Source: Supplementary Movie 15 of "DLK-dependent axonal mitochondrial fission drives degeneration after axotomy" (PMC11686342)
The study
The authors cut single axons of human iPSC-derived glutamatergic neurons (i3Neurons) with a laser, film the part of the axon still joined to the cell body, and test what the kinase DLK does in the response to injury.

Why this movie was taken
It belongs to a set in which DLK knockout neurons are given back either wild-type DLK or one of two mutant forms. Here the neurons are DLK knockout and express wild-type DLK tagged with GFP. Green shows mitochondria in one axon; the text does not say which mitochondrial marker was used alongside DLK-GFP, so the green may be a recoloured channel. Single panel. By the methods, five images are taken before the cut and then imaging continues for 5 min, one frame every 5 s; the cut should therefore fall at about 25 s. The printed clock reads minutes:seconds, 00:00 to 05:20, though labelled "sec". The cut site is not marked. Scale bar 25 µm.

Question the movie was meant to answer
In DLK knockout neurons given wild-type DLK, do the number, length or shape of axonal mitochondria change after the axon is cut, and if so, when and where?

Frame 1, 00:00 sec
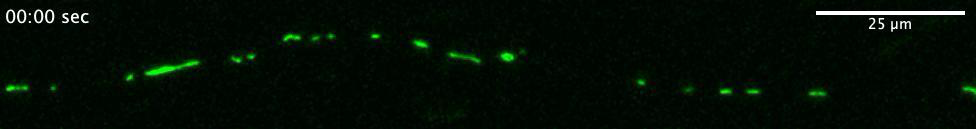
This is one axon of a human glutamatergic neuron, seen only through its mitochondria; the membrane and cytoskeleton are unlabelled, so the row of organelles traces its path. In axons generally, mitochondria supply ATP and buffer calcium. Kinesin and dynein carry some along microtubules while many stay docked, and fission by Drp1 balanced against fusion sets their length. DLK is a stress-activated MAP kinase kinase kinase that signals through JNK after axon injury. This neuron lacks its own DLK but carries wild-type DLK-GFP, so the test is whether restored kinase supports a mitochondrial response to the cut. Severing should let calcium in and depolarise the membrane, which could itself drive fission, swelling or arrest of transport.

The axon is still uncut, and this is its baseline. About 20 mitochondria are spread unevenly over roughly 160 µm, with a gap of about 20 µm near the middle. Most are dots or short rods of about 1–3 µm, but one reaches about 9 µm and another about 5 µm, so short and long forms already coexist before injury. In the close-up, one rod has uneven, beaded signal, which could be a single constricted mitochondrion or neighbours too close to resolve. The long ones will show fragmentation most clearly; a single frame cannot show which are moving.

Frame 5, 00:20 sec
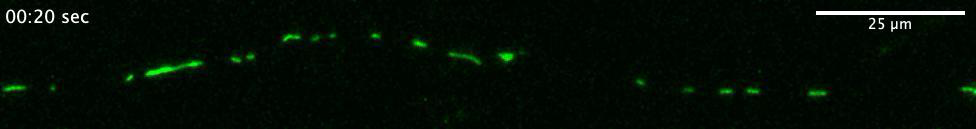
The axon is still intact, and its mitochondria are effectively parked. Each of the roughly 20 organelles keeps its place and spacing over 20 s, shifting by no more than about half a micrometre. Motor-driven mitochondria in other axons typically run at 0.3–1 µm/s, so any such run would have covered several micrometres. These are probably held by docking to microtubules or actin, which would keep ATP supply and calcium buffering local.

No fission or fusion is evident. The 9 µm mitochondrion is a thick segment joined by a thin neck to a smaller bulge. Its neck varies between beaded and smooth and is dimmest at 20 s, but signal still bridges it. This may be gentle stretching or matrix shifting within one organelle, or two organelles lying end to end. Because narrowing is already present before injury, a later break there alone would be weak evidence for a cut-induced response.

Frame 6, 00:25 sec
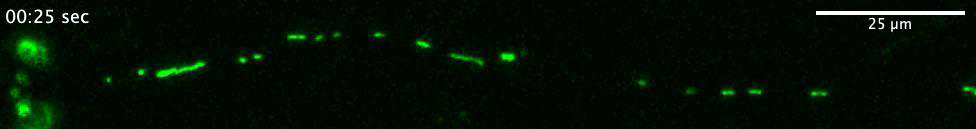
The axon has just been cut at the end marked by the new bright round bodies, and its stump is recoiling away from the injury. The dot nearest the cut is probably the one now about 9 µm further along. The next has moved about 2 µm, those beyond about 1 µm, and distant ones less than 0.5 µm. Displacement that fades with distance in this way suggests that axonal tension was released and the shaft shortened against its attachments, rather than motor transport. If the stump filmed is the one still joined to the cell body, this movement is toward the soma.

Mitochondria close to the cut are already changing shape: a 2 µm rod about 35 µm from it has become a dot. Sudden slack or an immediate response to the injury could each do this.

The rod that lay at the cut site is no longer recognisable. The bright bodies spread about 14 µm across the axon's path, far wider than an axon, so they are probably laser-damaged material or bubbles rather than swollen mitochondria. The 9 µm mitochondrion has lost about 1 µm of length, probably through compression by the recoil; a step now marks where its thick part meets the thinner one, but no gap separates them. No clear fission has occurred, and DLK signalling need not be invoked for this passive movement.

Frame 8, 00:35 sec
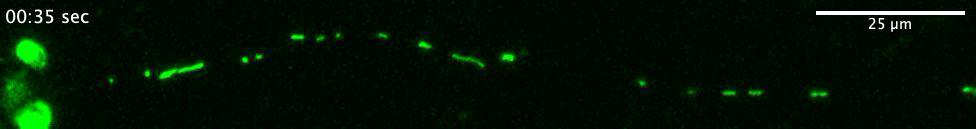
The cut axon is still settling, far more slowly than in the first recoil, while mitochondria on the near side of the central gap shorten without dividing. A 3 µm rod about 45 µm from the injury, bent before the cut and straight just after it, contracts to just over 2 µm without releasing a fragment; rods beyond the central gap keep their length. Its prompt change could be slack in the shaft or the start of active remodelling.

The second dot from the injury shifts about 1 µm away from it in 10 s, the nearest about 0.5 µm, and mitochondria beyond the gap stay put. Because the nearest dot moves less than the next, simple elastic recoil no longer explains everything; local cytoskeletal contraction or slow transport could contribute. One dot farther along also creeps about 0.7 µm between nearly still neighbours, perhaps by transport.

The long mitochondrion shortens by only about half a micrometre, to roughly 8 µm, again without losing a fragment. The 5 µm one becomes more curved but is not yet shorter. DLK-dependent fission is not evident.

The round bodies at the injury brighten and change shape, which suits persistent laser-damaged material better than short-lived bubbles.

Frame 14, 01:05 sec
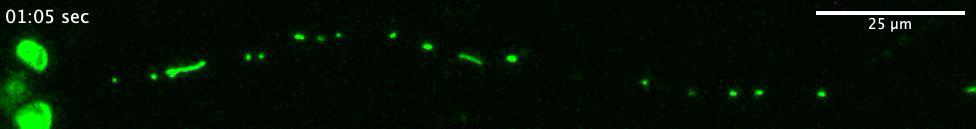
The axon's mitochondria are shortening and rounding up rather than dividing, and the change has travelled outward from the injury. It was under way about 45 µm from the cut within 10 s. Mitochondria about 65–80 µm away begin to shorten by roughly 00:40–00:50, two rods past the central gap (about 115–120 µm) are nearly compact by about 00:50, and one at about 135 µm collapses to a dot around 01:00. That is a spread of roughly 3–5 µm/s, slow enough for a chemical signal moving along the shaft. Spacing between the distant organelles barely changes, so shaft compression cannot explain their new shape. No daughters appear and the count stays at about 18.

Calcium entering at the cut is a plausible signal, though it is not imaged here: calcium changes mitochondrial shape through Miro1 in fibroblasts (PMC6798875), and in other severed axons mitochondrial calcium uptake is needed for injury-induced fission (PMC8209475). The 5 µm mitochondrion started on time but shrinks gradually, to about 4 µm, perhaps because it has more length to lose. The longest draws in its cut-facing end, to about 7 µm, and stays joined.

One dot advances about 1.5 µm away from the cut, then stalls, suggesting slow transport. DLK's role cannot be judged without the knockout comparison.

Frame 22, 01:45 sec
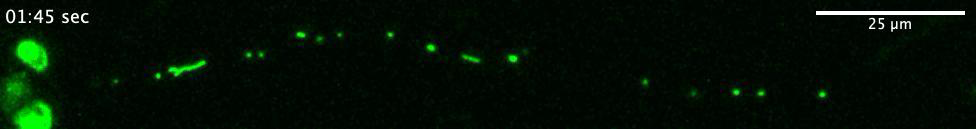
The mitochondria past the central gap hold their rounded shape while those nearer the cut keep remodelling slowly, again without a clear division. The three dots formed earlier stay compact for the full 40 s, so this is a lasting change rather than a flicker. The formerly 5 µm mitochondrion shrinks further, from about 4 to 3 µm, and releases no visible fragment. Its ends draw in gradually, which points to cytoskeletal or matrix remodelling, possibly calcium-linked, rather than fission.

The longest mitochondrion shortens slightly, to about 6.5 µm, and its cut-facing end now looks forked. Its earlier step has opened into two prongs, as if its two parts were sliding past each other; they could be two organelles that overlap, or one that has branched or folded back. Nothing separates.

The second dot from the injury creeps another 0.8 µm away from it while the nearest hardly moves, so retraction has slowed and become uneven without quite stopping.

The farthest mitochondrion draws its near end outward by about 2 µm and then leaves view, so the shape change or slow movement has reached it too. Its loss from the field, not fusion, takes the count from 18 to 17.

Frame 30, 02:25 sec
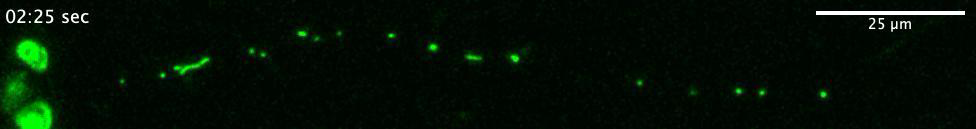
The cut axon's near end is retracting again, slowly, while its mitochondria still do not divide. Over 40 s the nearest dot moves about 1.2 µm away from the injury, the second and the long mitochondrion about 0.7–0.8 µm, the next pair about 0.4 µm and those beyond less, mostly in the first 25 s. This graded, decelerating shift probably reflects cytoskeletal contraction or viscous relaxation.

The long mitochondrion, now just over 6 µm, keeps its forked end. The signal joining the shorter prong to the body weakens and recovers repeatedly without falling to background, so the fainter junction now is not evidence of fission; a second organelle pushed alongside by shaft shortening would also explain it. The formerly 5 µm mitochondrion shortens slightly, to roughly 2.5–3 µm, without a lasting split.

Past the central gap, the first dot steps about 0.8 µm toward the cut around 02:10 while its neighbours hold. That suggests brief motor transport, so motility is not wholly abolished.

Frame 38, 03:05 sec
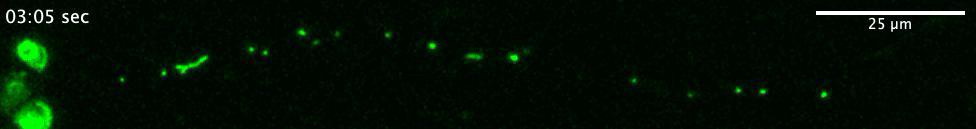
The cut axon has come close to mechanical rest, and its mitochondria hold their remodelled shapes. The nearest dot, the second dot and most organelles beyond them stay within about 0.3 µm of their places for 40 s, so the renewed retraction has ended. The count remains 17, the formerly 5 µm mitochondrion stays near 2.5 µm, and the dots past the central gap stay compact.

The forked mitochondrion's shorter prong is again clearly joined to its body, which supports reading the faint junction as fluctuation rather than fission. The whole organelle is perhaps 0.5 µm shorter, close to the measurement limit.

The first dot past the gap moves about another 1 µm toward the cut, over half of it in the last 5 s, while its neighbours barely move. Its repeated steps oppose the earlier retraction and probably reflect intermittent motor transport, kinesin-driven if this is the stump joined to the soma. Transport is therefore sparse but possible; without knockout comparison, none of this can be assigned to DLK.

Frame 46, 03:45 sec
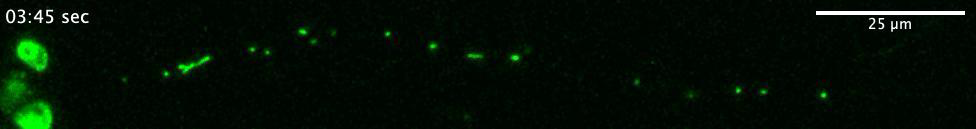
The axon's mitochondria keep their remodelled shapes and still do not divide, while a few shift by small independent steps. The first dot past the central gap stays put until about 03:30, then steps roughly 0.6 µm away from the cut, against its earlier direction, while its neighbours hold. This weakens my kinesin-only reading: opposing motors, or loose tethering to the cytoskeleton, would better explain back-and-forth steps. Nearer the injury, two faint adjacent dots creep about 0.7–0.9 µm toward it after 03:20, while the brighter organelle beside them barely moves. That suggests local transport or drift rather than whole-shaft motion.

The nearest dot and the forked mitochondrion move only 0.3–0.5 µm away from the cut, so little retraction remains. The fork's prong now lies closer to the body, but nothing separates and the count stays 17. The nearest dot has faded to roughly 40% of its brightness just after the cut. Other mitochondria have faded too, so bleaching probably explains much of this; lost focus or damage could add the rest, and the unknown marker prevents reading it as depolarisation.

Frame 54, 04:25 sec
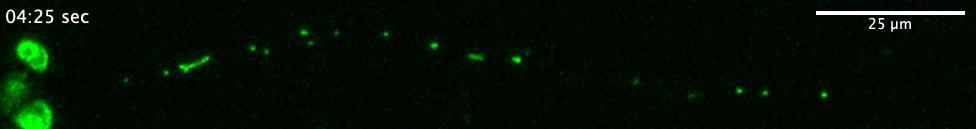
The axon is mechanically quiet, so the small movements that remain belong to individual mitochondria rather than to the shaft. One dot midway between the cut and the central gap drifts about 0.7 µm away from the injury by 04:05, then reverses and travels about 1 µm toward it by 04:25, while the nearest dot and most neighbours stay within about 0.4 µm. The first dot past the gap does the opposite, about 0.7 µm toward the cut and then partly back. Reversals at about 0.05 µm/s are far slower than a sustained motor run, so these are probably organelles on slack tethers or pulled by competing motors.

The forked mitochondrion is now about 5.4 µm long and its two short prongs remain at the cut-facing end, blunter than before. It is drawing in without shedding a piece; whether it is one branched organelle or two overlapping ones cannot be told. The formerly 5 µm mitochondrion looks two-lobed around 04:05 but is continuous again by 04:10. The count stays 17, still without DLK-attributable division.

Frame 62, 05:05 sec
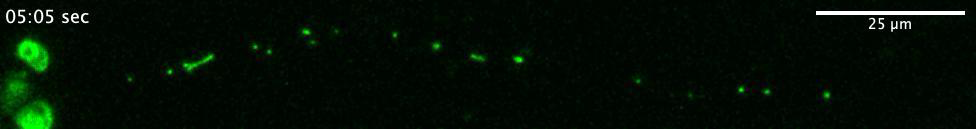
The axon's mitochondria still hold their remodelled, undivided shapes 4 min 40 s after the cut, while the stump shortens slightly once more. The nearest and second dots and the long mitochondrion move 0.6–0.7 µm away from the injury, mostly by 04:40, against about 0.2–0.4 µm for most organelles farther away. The damaged material stays put, so simple field drift is unlikely; this fits residual cytoskeletal contraction, or a small attachment giving way.

The dot midway to the gap reverses yet again, moving about 1.3 µm away from the cut within 15 s and then nearly stalling. Its neighbours barely move, so motors or a loose tether probably act on it alone.

The long mitochondrion remains about 5.4 µm and still carries its short fork at the cut-facing end. The formerly 5 µm one stays near 2.5 µm and the count stays 17. In this axon, injury is followed by shortening and rounding without clear fission; whether wild-type DLK contributes requires the knockout and mutant comparisons.

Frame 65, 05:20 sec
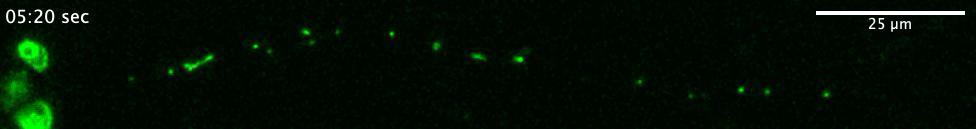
The axon ends the recording, 4 min 55 s after the cut, mechanically quiet and with its mitochondria still shortened but undivided. The nearest and second dots and the long mitochondrion stay within about 0.2 µm, so the slow shortening of the stump has stopped again. The dot midway to the gap reverses once more, moving about 0.8 µm toward the cut by 05:15 and then about 0.3 µm back, while its neighbours hold. Repeated reversals without net progress favour a loose tether or competing motors over directed transport.

The long mitochondrion stays just over 5 µm and keeps its short fork. The faint dot past the gap blurs and returns, probably through focus, and the count remains 17.

Over the whole movie, mitochondria shortened and rounded, mostly in the first minute or two, starting near the cut and then well beyond the recoil zone, without clear fission. This fits a signal spreading from the injury, perhaps calcium, but one axon cannot show that DLK is needed.

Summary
Before the cut, about 20 mostly stationary mitochondria line this axon, ranging from dots to a rod of about 9 µm. By 00:25 laser damage appears at one end and the stump has recoiled. The nearest mitochondrion moves about 9 µm and distant ones hardly at all, as expected if axonal tension is released. Retraction continues slowly over the next minute, by about 1–3 µm near the cut, and in small later bouts around 01:45–02:25 and 04:25–04:40, probably through cytoskeletal contraction or viscous relaxation.

The mitochondria also change shape, in order of distance. A rod about 35 µm from the cut is a dot by 00:25, one at 45 µm has contracted by 00:35, and three at 115–135 µm become dots between about 00:50 and 01:05. The 5 µm mitochondrion shortens to about 2.5 µm, and the longest, whose cut-facing end forks, ends just over 5 µm. No clear division occurs; a few organelles step and reverse slowly, suggesting competing motors or loose tethers. Calcium entering at the cut is a plausible trigger, since it changes mitochondrial shape through Miro1 in fibroblasts (PMC6798875), but it was not imaged.

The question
Partly answered. In this knockout axon given wild-type DLK, mitochondria become shorter and rounder after the cut. Frames 00:00, 00:35 and 02:25 show this first near the injury and then far beyond the recoil zone; 03:45 and 05:20 show it persists. Number does not visibly rise: about 20 before, 18 after a minute and 17 at the end. One rod is lost to view at the cut and another leaves the field, so the decline is not evidence of fusion. Brief divisions within crowded or faint organelles, or at the fork, could be missed. In the study's wild-type axon (Supplementary Movie 11), by contrast, long mitochondria break into separate pieces. In its knockout axon without added DLK (Movie 12), mitochondria also shorten, to an average of roughly 60% of their starting length, much as here. Shortening alone therefore cannot be credited to DLK. These are single axons with different starting lengths; many axons, including uncut ones, are needed.

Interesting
First, the shape change spreads outward at roughly 3–5 µm/s (moderately confident). A diffusing or regenerating signal such as calcium could do this. Imaging calcium and mitochondria together at higher speed, in calcium-free medium and with a Miro1 calcium-binding mutant, would test it.

Second, mitochondria shorten more than their axon. The span between organelles flanking the longest mitochondrion shrinks by roughly 20%, but the mitochondrion by about 45%; around the 5 µm one, roughly 5% against half. Active remodelling therefore probably adds to compression (fairly confident; fading of the signal may exaggerate it slightly). Labelling microtubules and membrane would separate organelle from shaft change.

Third, the three distant dots end about 1.5–2.5 µm farther from the cut, while the first dot past the gap ends near where it began. Uneven anchoring or local contraction could explain this, as could a slack tether for the dot midway to the gap that reverses repeatedly late on (low confidence). Faster imaging with kinesin or dynein inhibition, or syntaphilin loss, would distinguish tethers from motors.

